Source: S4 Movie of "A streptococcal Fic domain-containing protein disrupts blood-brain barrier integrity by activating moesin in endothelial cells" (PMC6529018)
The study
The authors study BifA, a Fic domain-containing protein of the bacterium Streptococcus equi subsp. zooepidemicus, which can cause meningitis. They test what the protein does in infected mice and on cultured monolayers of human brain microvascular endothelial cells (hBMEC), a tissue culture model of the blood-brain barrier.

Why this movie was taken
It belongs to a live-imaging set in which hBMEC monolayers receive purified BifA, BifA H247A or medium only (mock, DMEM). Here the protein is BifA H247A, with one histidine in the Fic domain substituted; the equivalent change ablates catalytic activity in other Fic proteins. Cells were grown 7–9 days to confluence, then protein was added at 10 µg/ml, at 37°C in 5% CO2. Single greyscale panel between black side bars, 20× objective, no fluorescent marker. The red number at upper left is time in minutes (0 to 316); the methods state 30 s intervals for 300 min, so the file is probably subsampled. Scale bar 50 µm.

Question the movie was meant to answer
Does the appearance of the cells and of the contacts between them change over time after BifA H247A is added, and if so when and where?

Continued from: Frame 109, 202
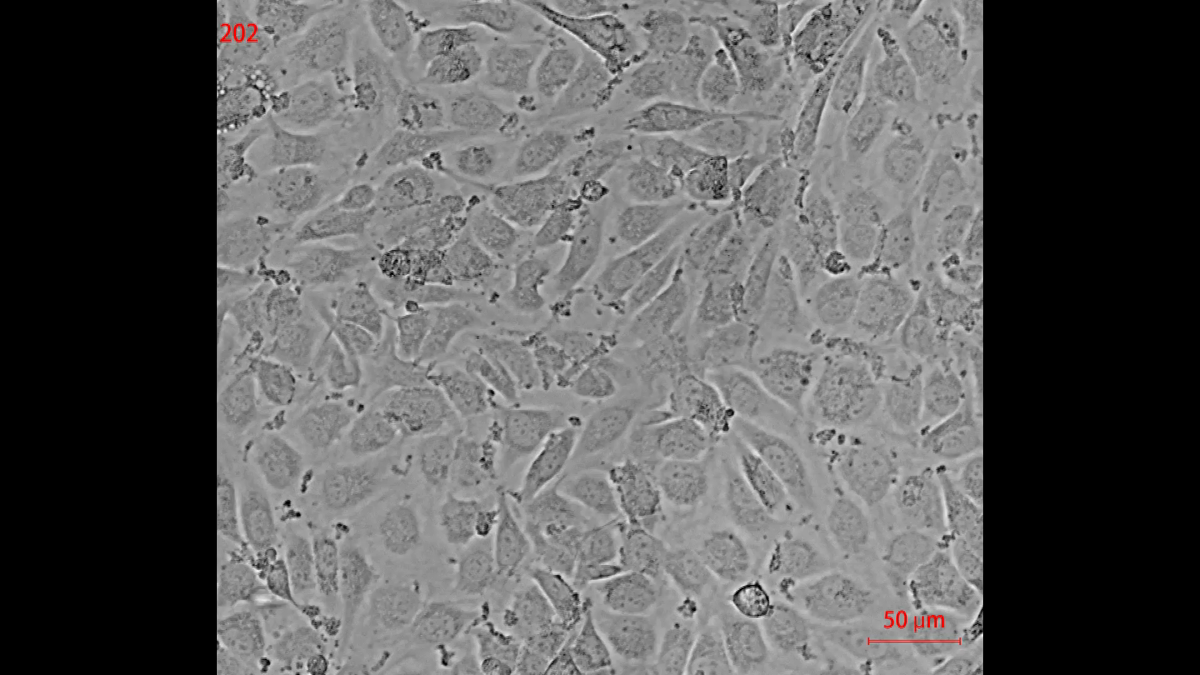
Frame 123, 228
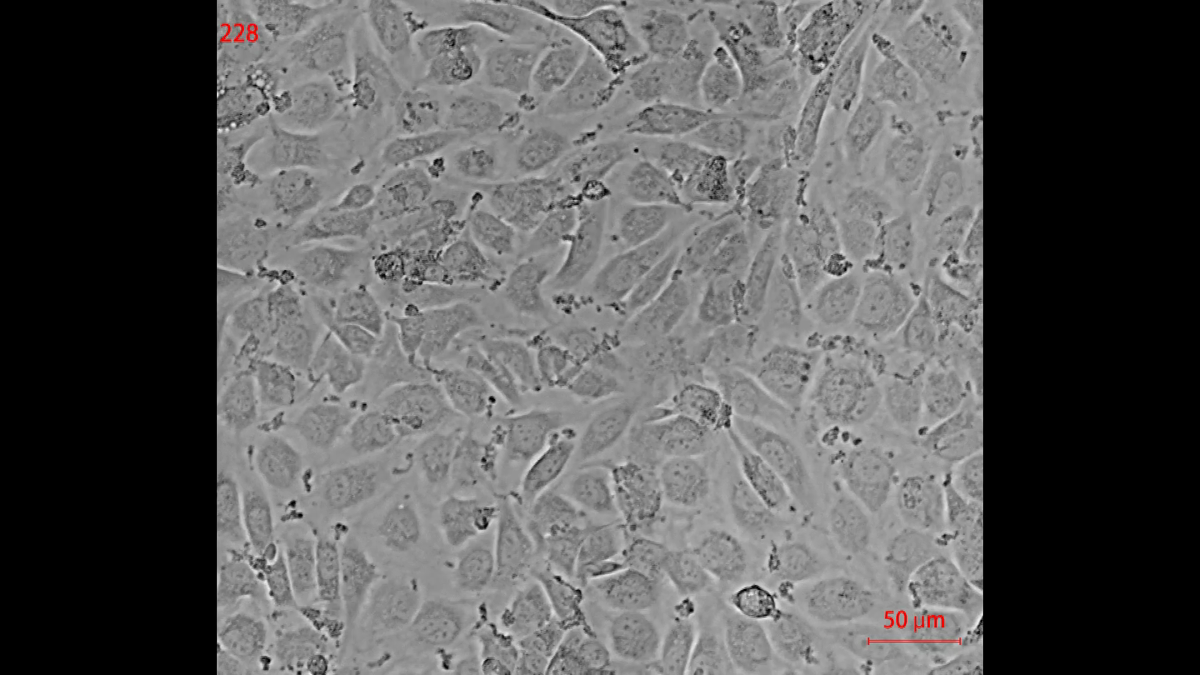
The endothelium keeps balancing retraction with spreading, and its sheet remains joined at 228 minutes. To the right of and below the triangular cell, its waisted neighbour, now kidney-shaped, gradually broadens and loses contrast along its lower side. It is probably extending a thin, actin-driven edge over new matrix adhesions. The elongated cell beside it keeps a concave side, probably still under actomyosin tension. Farther below, in the crowded group beside a line of debris, one cell rounds into a sharply bounded oval while the next flattens, with no gap opening between them.

At the lower left, the dark spindle cell beside the vacated site loses its thin tail and shortens into a compact, straight-sided body between its neighbours. Loss of the tail probably reflects release of its lower adhesion; whether the cell is settling or failing is not yet clear.

The large refractile cell shifts between rounded and pointed outlines, ending lemon-shaped without a furrow. Its cortex or attachments are probably still changing, so it may not yet be dead. Changes remain cell-by-cell, without a common direction; junction permeability is untested.

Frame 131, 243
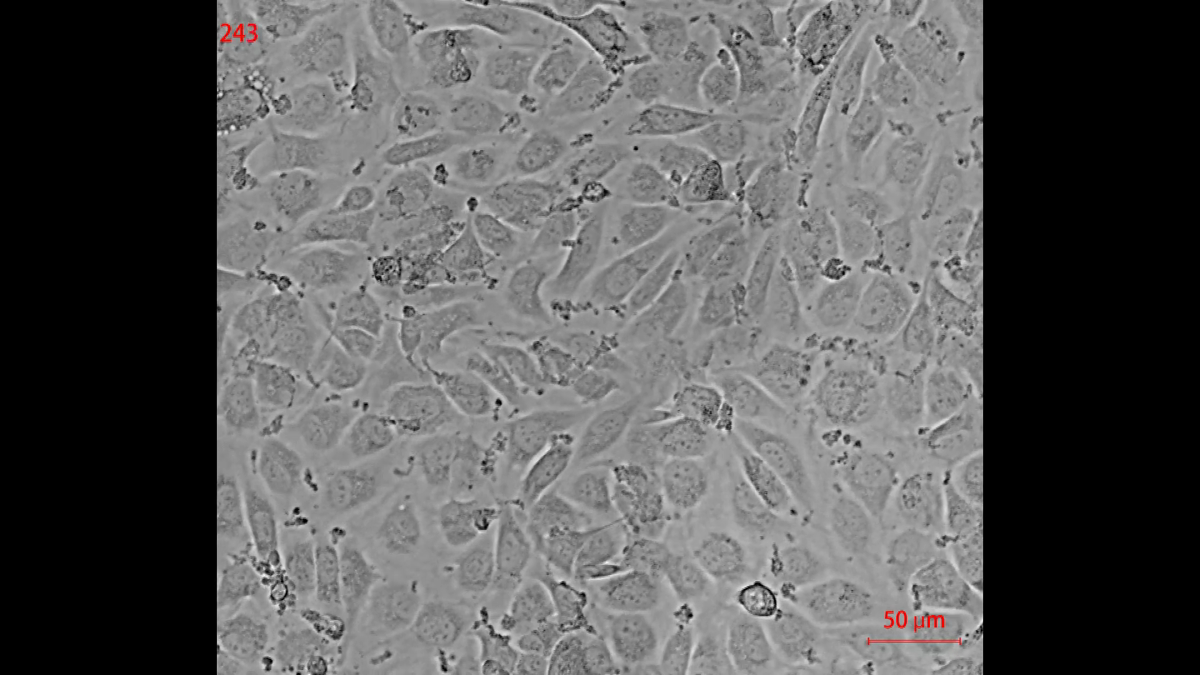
A second endothelial cell at the lower left appears to die by apoptosis, next to the place where the first blebbed near 28 minutes. The compact neighbour is still intact at 228 minutes, but by about 232 a cluster of round blebs has taken its place. The blebs swell and shift, then become smaller and darker by 243. The abrupt start matches the first death, although no death marker confirms it. Two deaths side by side could reflect local crowding, poor adhesion there or chance. A loose vesicular body also lodges in the debris just below, possibly the earlier remnant that drifted off or another fragment. The neighbour above lengthens toward the site, and no gap spreads.

Elsewhere, a broad cell below the vacuolated round cell gains a deeply concave lower edge, while the cell beside it narrows into a tail. The triangular cell again draws out a pointed upper end. Both probably reflect local edge tension between surviving adhesions. The large refractile cell remains undivided. Deaths this few amid such turnover cannot be attributed to BifA H247A without the mock movie.

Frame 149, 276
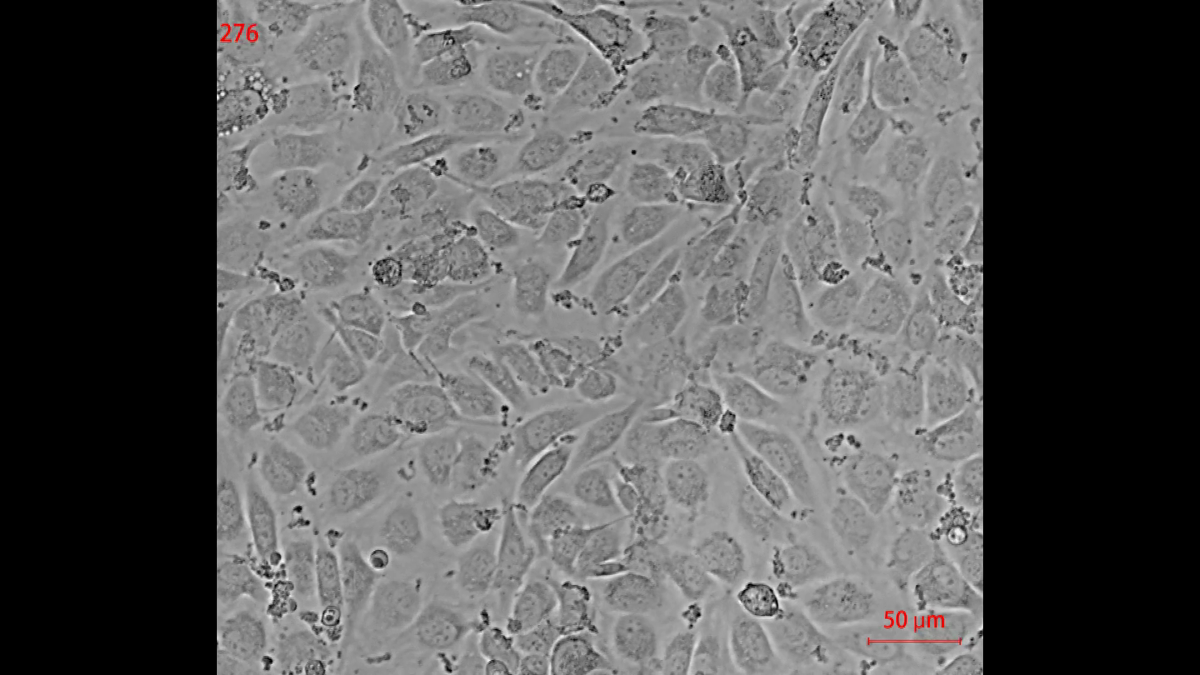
A third endothelial cell, near the right edge, probably dies by apoptosis, and a fourth follows higher along that edge. The first is intact at 248 minutes; a bubbly, granular cluster replaces its narrow body by 252, then condenses into dark fragments around one bright vesicle by 276. Higher up, a flat wedge-shaped cell becomes granular at its margins at about 273 and is packed with round vesicles by 276. The abrupt starts resemble the two lower-left deaths, but again no death marker confirms them.

At the lower left, a round body with a dark core drifts in and settles at the lower end of an elongated cell by 271-273, possibly an apoptotic fragment. Another round body appears by 276 over thin cytoplasm nearby; this suddenness also suggests arrival from the medium rather than local rounding.

Elsewhere, the triangular cell withdraws its pointed upper end again and becomes compact, while the kidney-shaped cell squares off and the dark angular cell near the upper centre flattens further. Surviving cells thus still exchange tension for spreading, and no gap widens around the remnants. Four scattered deaths could be background turnover; only the mock movie can show whether BifA H247A raises the rate.

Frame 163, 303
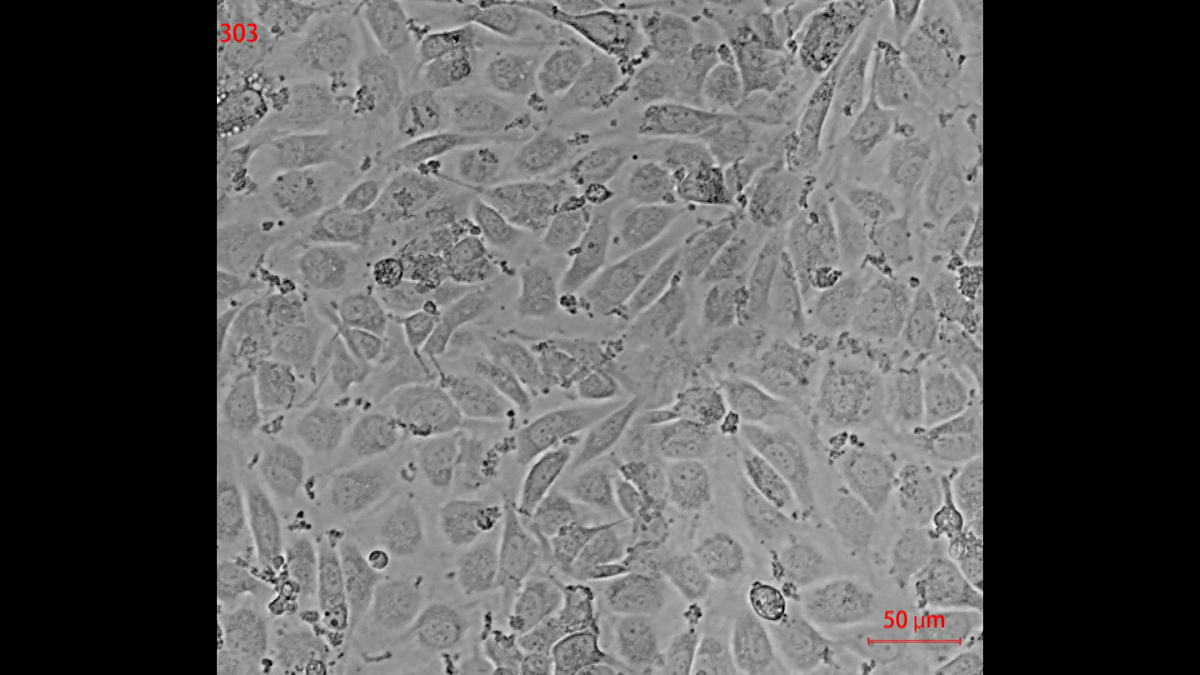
The endothelial cell dying near the right edge gathers itself into one body, while the surrounding sheet stays joined. Its fragments and bright vesicle merge by about 290 minutes into a dark-rimmed round body, which then joins a thin stalk above it by 297-303. The stalk forms from a leftover fragment at the cell's old upper attachment, so it is probably stretched membrane or a retraction fibre. Pale vesicles come in from the field's edge beneath the body from about 282 minutes; they could be blisters of this cell or parts of another dying cell. Higher along that edge, the vesiculated cell collapses into a dense granular clump, which fits late apoptosis.

At the lower left, the elongated cell probably begins to engulf the round body that settled at its end: the body's bright rim opens between about 290 and 303 minutes and its dark cores come to lie within the cell's outline. Endothelial cells can clear apoptotic cells as non-professional phagocytes (PMC5712531), but the body could instead be flattening on the surface.

Below the vacuolated round cell, one cell draws into a small, tailed triangle and its neighbour becomes elongated, probably through local actomyosin tension. The large refractile cell loses its lemon-shaped points and becomes oval, still undivided. Five hours after BifA H247A was added, no gap spreads and no common retraction appears.

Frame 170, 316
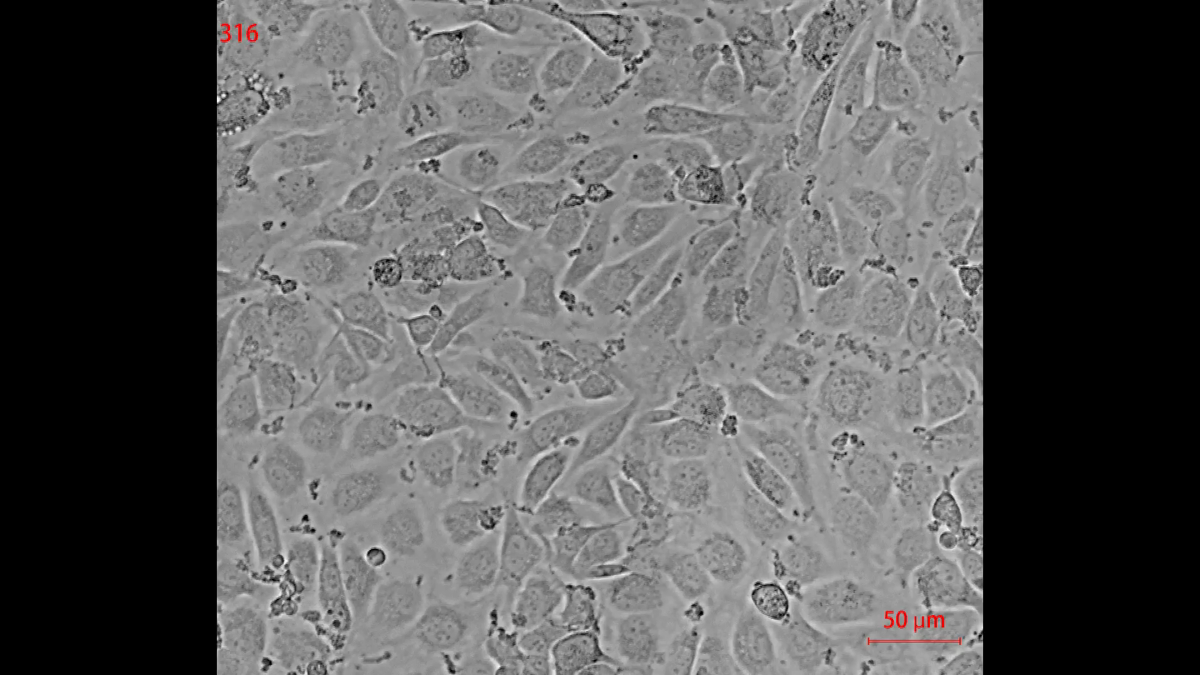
The endothelium ends the recording, 316 minutes after BifA H247A was added, still joined, with tension and spreading changing cell by cell. Near the right edge, the stalked body broadens into a teardrop by about 310 minutes with a paler, granular interior, as its stalk shortens and a pale vesicle beneath becomes a distinct sphere. Swelling as a dying cell loses ion control could explain this, but so could a cell relaxing its cortex and respreading, so death is not certain for this one. Higher along that edge, the granular clump becomes more compact, which favours death.

At the lower left, the rim of the body beside the elongated cell is gone, and its dark cores now lie in clear spaces within that cell's lower end, which strengthens the case for engulfment without proving it.

The dark cell near the upper centre draws its right side inward and rounds again, so its reattachment was not lasting. The large refractile cell remains undivided.

No gap spreads and no collective contraction appears. The visible contacts are therefore largely preserved, but without a junction marker or a permeability assay this cannot show an intact barrier, and this movie alone cannot show that the histidine matters.

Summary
Human brain microvascular endothelial cells form a barrier by balancing actomyosin tension against adhesion to neighbours and matrix. With BifA H247A present, the sheet stayed visibly joined from 0 to 316 minutes, while single cells retracted and others spread. One cell released its tail between about 62 and 77 minutes; the triangular cell withdrew and re-extended its upper end between about 176 and 276 minutes. These exchanges had no common direction and left no growing gap.

At the lower edge, a cell with a probable metaphase plate at 93 minutes cleaved by 106, and its daughters had flattened by about 133, so cytokinesis and readhesion still worked there. Four cells blebbed abruptly, probably by apoptosis: one at the lower left at 26–28 minutes, its neighbour by about 232, one near the right edge by 252 and one higher along that edge by 276. The first remnant floated off at about 198. The third gathered into a stalked body, so its fate is uncertain. A large refractile cell stayed undivided throughout.

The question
Cell appearance changes locally throughout, but contacts across the monolayer change little. Frames 0, 93, 151, 243 and 316 show the same crowded sheet, with thin, probably cytoplasmic areas between cell bodies and no coordinated contraction or spreading gap. Probable deaths are scattered in time: one early at the lower left (26–28 minutes), the others late, at the lower left and right edge (232–276).

The companion movies sharpen this. In a wild-type BifA movie, an empty space with fringed cell edges is open by 110 minutes and persists, and another is open by 334; nothing comparable appears here. Both medium-only movies also show several cells breaking into bleb clusters, so the deaths here need no effect of the protein, although the rates were not counted systematically. The other H247A movie shows a closer view of this same field, so it is not an independent repeat.

The movie answers the question fairly clearly for visible shape and cohesion, but not for junction sealing, which is unlabelled. The contrast with wild-type BifA is consistent with a need for the histidine, but rests on few fields.

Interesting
1. Endothelial cells still divide in a monolayer grown 7–9 days. One division is certain from cleavage (101–106 minutes), so contact inhibition is probably incomplete; its frequency is unknown. EdU or Ki-67 staining, with VE-cadherin imaging through mitosis, would show how often cells cycle and whether junctions persist.

2. The large refractile cell remains undivided for over five hours, yet its outline shifts from round to pointed to oval. It could be arrested in mitosis, or detaching and dying with an active cortex. I am confident of the persistence, but not the cause. A live DNA dye, phospho-histone H3 staining and propidium iodide would separate these possibilities.

3. Endothelial cells may clear their own dead. No visible hole remains where the first dead cell floated off, and an elongated cell at the lower left seems to take in a round body between 271 and 316 minutes. Endothelial cells can engulf apoptotic cells (PMC5712531), but here it is tentative. Caspase-3 and membrane-permeability reporters, a pH-sensitive label on the dying cells, and labelled ZO-1 with a local tracer would test death, uptake and sealing; death counts across all treatments would test for a protein effect.

